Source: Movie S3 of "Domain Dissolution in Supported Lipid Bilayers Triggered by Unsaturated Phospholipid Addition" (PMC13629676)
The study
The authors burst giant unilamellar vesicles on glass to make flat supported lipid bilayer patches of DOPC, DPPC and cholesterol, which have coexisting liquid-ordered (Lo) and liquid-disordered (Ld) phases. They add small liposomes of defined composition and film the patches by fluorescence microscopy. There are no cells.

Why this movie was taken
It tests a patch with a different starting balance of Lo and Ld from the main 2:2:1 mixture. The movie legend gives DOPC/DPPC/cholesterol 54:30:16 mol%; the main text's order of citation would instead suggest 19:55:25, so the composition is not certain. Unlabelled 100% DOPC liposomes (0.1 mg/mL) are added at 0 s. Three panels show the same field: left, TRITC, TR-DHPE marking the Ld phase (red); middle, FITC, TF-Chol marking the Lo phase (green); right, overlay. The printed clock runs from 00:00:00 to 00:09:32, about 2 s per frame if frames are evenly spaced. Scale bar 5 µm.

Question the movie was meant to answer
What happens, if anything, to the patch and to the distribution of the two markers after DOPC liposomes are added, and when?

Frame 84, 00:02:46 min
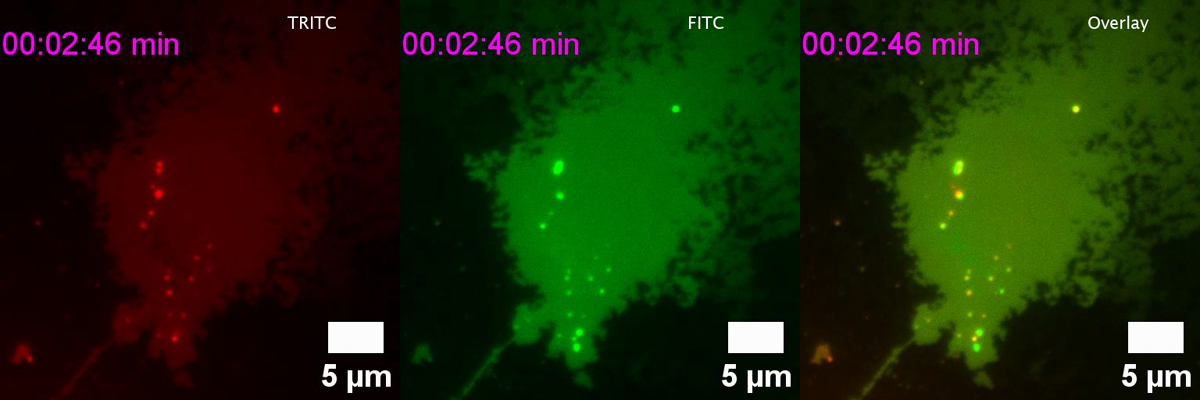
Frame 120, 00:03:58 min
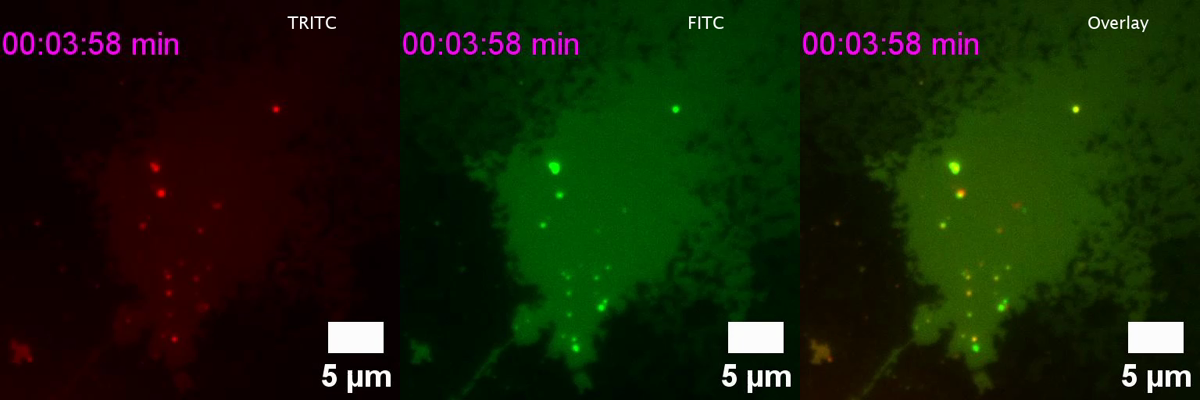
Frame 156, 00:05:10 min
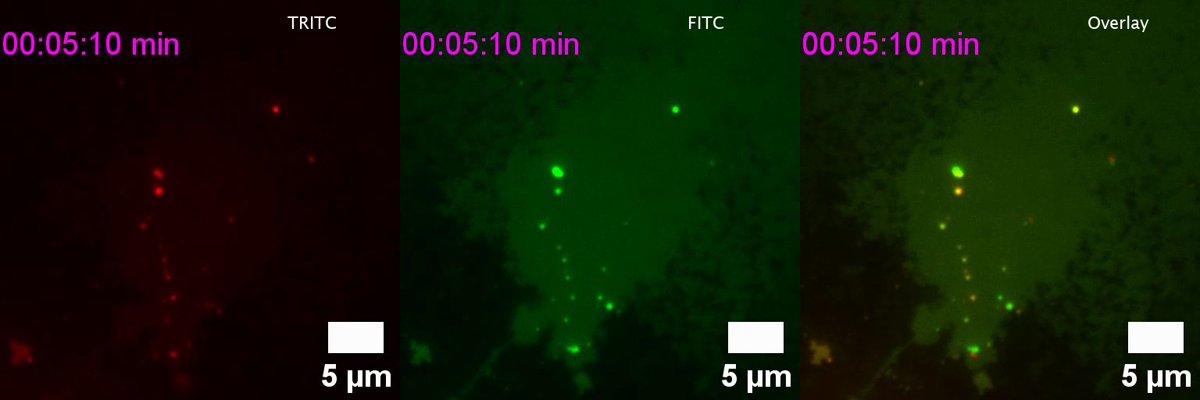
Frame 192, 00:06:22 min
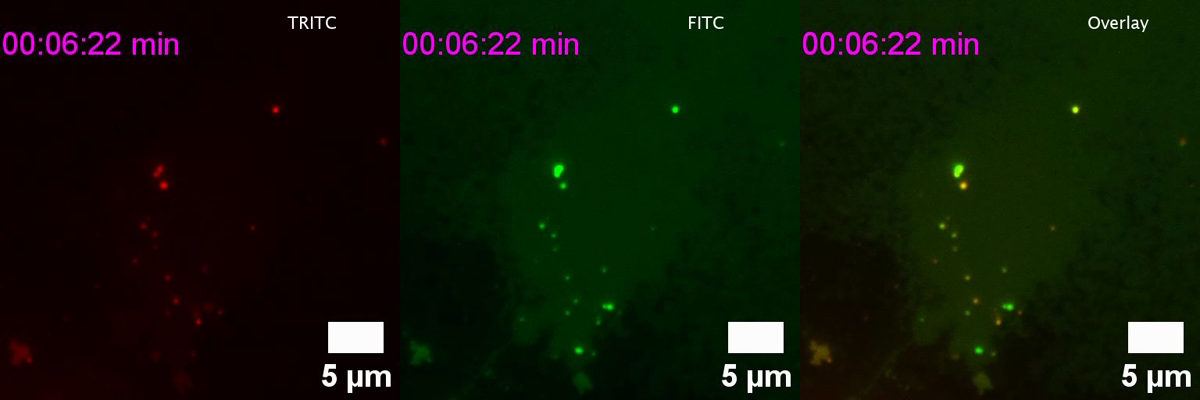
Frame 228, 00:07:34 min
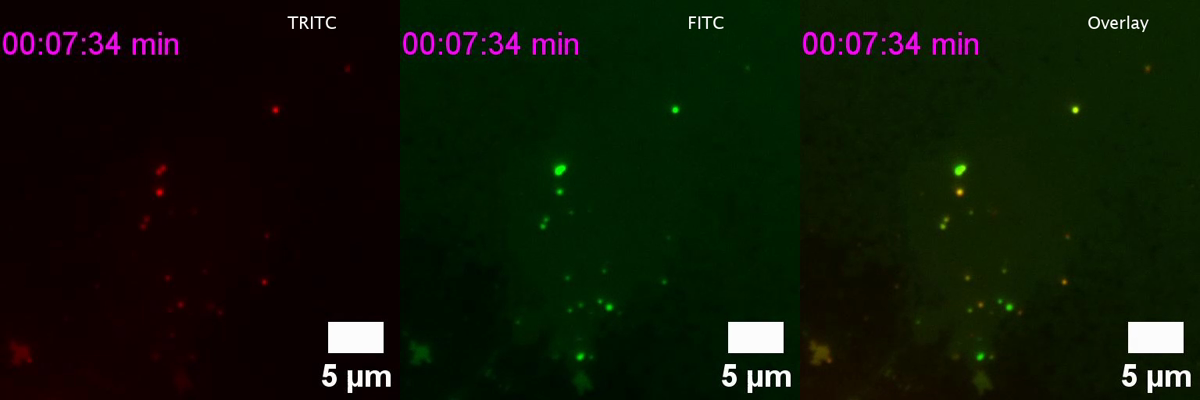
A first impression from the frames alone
A sharp brightness step stays near the old margin for minutes while the core is nearly even inside. Seen: from about 2:10 the core is nearly uniform but meets dimmer surrounding membrane at a step. The step stays in almost the same place and fades slowly until about 7:30. Known: free lipid diffusion in a continuous fluid bilayer should smooth a step into a gradient within tens of seconds over a few micrometres. Inference: dye escape looks limited at the edge, as if the newer membrane joins the core through narrow necks, is porous below resolution, or formed separately on the glass and connected only at some points. That would change the growth picture from a simply expanding sheet to a core leaking into a lacework.

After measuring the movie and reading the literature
Dye leaves membrane patch slowly through lacy border
In one movie, where new membrane grew around a fluorescent patch as a lace full of gaps, the dye stayed brighter inside the solid patch for minutes and stepped down within about a micrometre at its border; where the same patch grew as a solid sheet there was no such step at the old margin.

Limits first: this is one patch in one movie. Photobleaching across the border and high-resolution imaging of the new membrane were not done and cannot be run here, so the step is shown but its cause is inferred.

A flat membrane patch was fed unlabelled DOPC liposomes. Its dyes should spread into the new membrane; at the authors' diffusion coefficient (1.83 µm²/s, another dye and starting mixture) a few micrometres should even out within tens of seconds. Instead a bright core kept a sharp border for minutes.

The border is real. With the core outlined once, at frame 96, green brightness at 5:10 drops from 0.91-1.00 just inside to 0.59-0.75 about a micrometre outside in 4 of 4 gap-rich sectors, while the core is nearly even. The SE step is still 0.95 to 0.81 at about 9:00. In SE and E it lies beyond the original margin, about where solid growth gave way to lace. In the 1 clearly solid sector (NE) there is no step at the old margin. S1 and S2, with the same dyes and liposomes, show none, but they grew mostly solid and so do not test the lace. No clear repeat was found in 5 other movies. S6 keeps a red step without visible lace, a warning that lingering steps can have other causes.

Diffusion on a gap-free sheet, started from frame 96, erases the step (SE outside 0.88 at 5:10, observed 0.62). Blocking visible gaps roughly restores mean dimness, largely because gaps are dark. The strands then come out too bright in SE (90th percentile 0.92, observed 0.73), but not in NW beside the edge, and slower diffusion or a stricter gap mask narrows the mismatch. Unseen necks or pores are therefore possible, not shown; an equilibrated but finely porous membrane is the main rival.

The paper's Fig S5 shows this border without discussing it. Its text describes a faint bright remnant at 300 s in a pure DOPC patch, jagged random growth, and dim edges put down to diffusion distance. The nearest other paper opened, PMC9097520, found polymer patches held at different brightness by about 100 nm gaps. What is left as new is modest: a leaky, slowly healing lipid version, tied within one patch to how the membrane grew.

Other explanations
1. Coverage only (about 25%): dye has equilibrated and outside looks dim because part of the area is gaps, some below resolution. For: resolved gaps alone give about the mean brightness; SE is a flat plateau outside (0.62 and 0.62); contrast fades as holes fill. Against: red steps more than green (SE frame 138, 0.47 against 0.61), which pure coverage does not predict, though red background and compression are uncertain. 

2. Ordinary diffusion into a growing gap-free sheet, the authors' reason for dim edges (about 5% as sole cause). For: fits the smooth profiles of S1, S2 and NE. Against: the model loses most of the step within about 50 s. 

3. Phase or partition difference between core and new membrane (about 5%). For: S6 keeps a red step at the old outline for over 10 min with no visible lace, so a lingering step need not mean gaps; unexplained. Against: in S3 both dyes step the same way and the NE shows none; in S4 phase contrast is opposite in red and green. 

4. Display, focus, bleaching or compression (about 5%). Against: smooth NE and stepped SE in the same frames. A changing background was not modelled: the dark lower-left rose from 7 to about 20 grey levels, which would make late steps look smaller.

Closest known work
PMC13629676 (source, opened): shows the phenomenon in Fig S5 and describes a lingering bright remnant for Fig 4. Left over: the step's shape, its sector dependence, and the model test against free diffusion. 

PMC9097520 (opened at keyword passages; nearest other paper): touching supported polymer patches keep different brightness because of about 100 nm gaps seen by AFM but not by epifluorescence. Same: a brightness step held by gaps at patch edges. Different: polymer, static, complete block, healed by heating; here lipid, leaky, healing as holes fill. It says lipid patches, unlike polymer, fuse spontaneously. 

PMC11869362 and PMC2680641: search results only, not opened. Obstructed diffusion in incomplete bilayers is familiar general knowledge; searches returned no direct paper.

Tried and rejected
Radial sectors about one centre located the step but blurred the irregular margin; replaced by a frame-96 outline, whose NE part follows the tongue tip and so cannot test the old margin there. 

The first masked simulation seemed to show visible voids suffice; void pixels had been set to zero, so this was mostly coverage. Membrane-only comparison gave SE strands 0.90-0.92 against 0.67-0.69 observed, but blur dims real strands, so a blurred forward model followed, which kept most of the SE and E mismatch and little in NW. 

A run labelled 'mask shifted' did not shift the mask; it restarted from a smooth profile and ended the same, so it is not a void-position control. 

A lower outside D on a gap-free sheet (5 to 50 fold) puts 0.89-0.96 next to the edge, against 0.62-0.75 observed, though 50 fold gives 0.67-0.73 at 2-3 µm against 0.60-0.62.

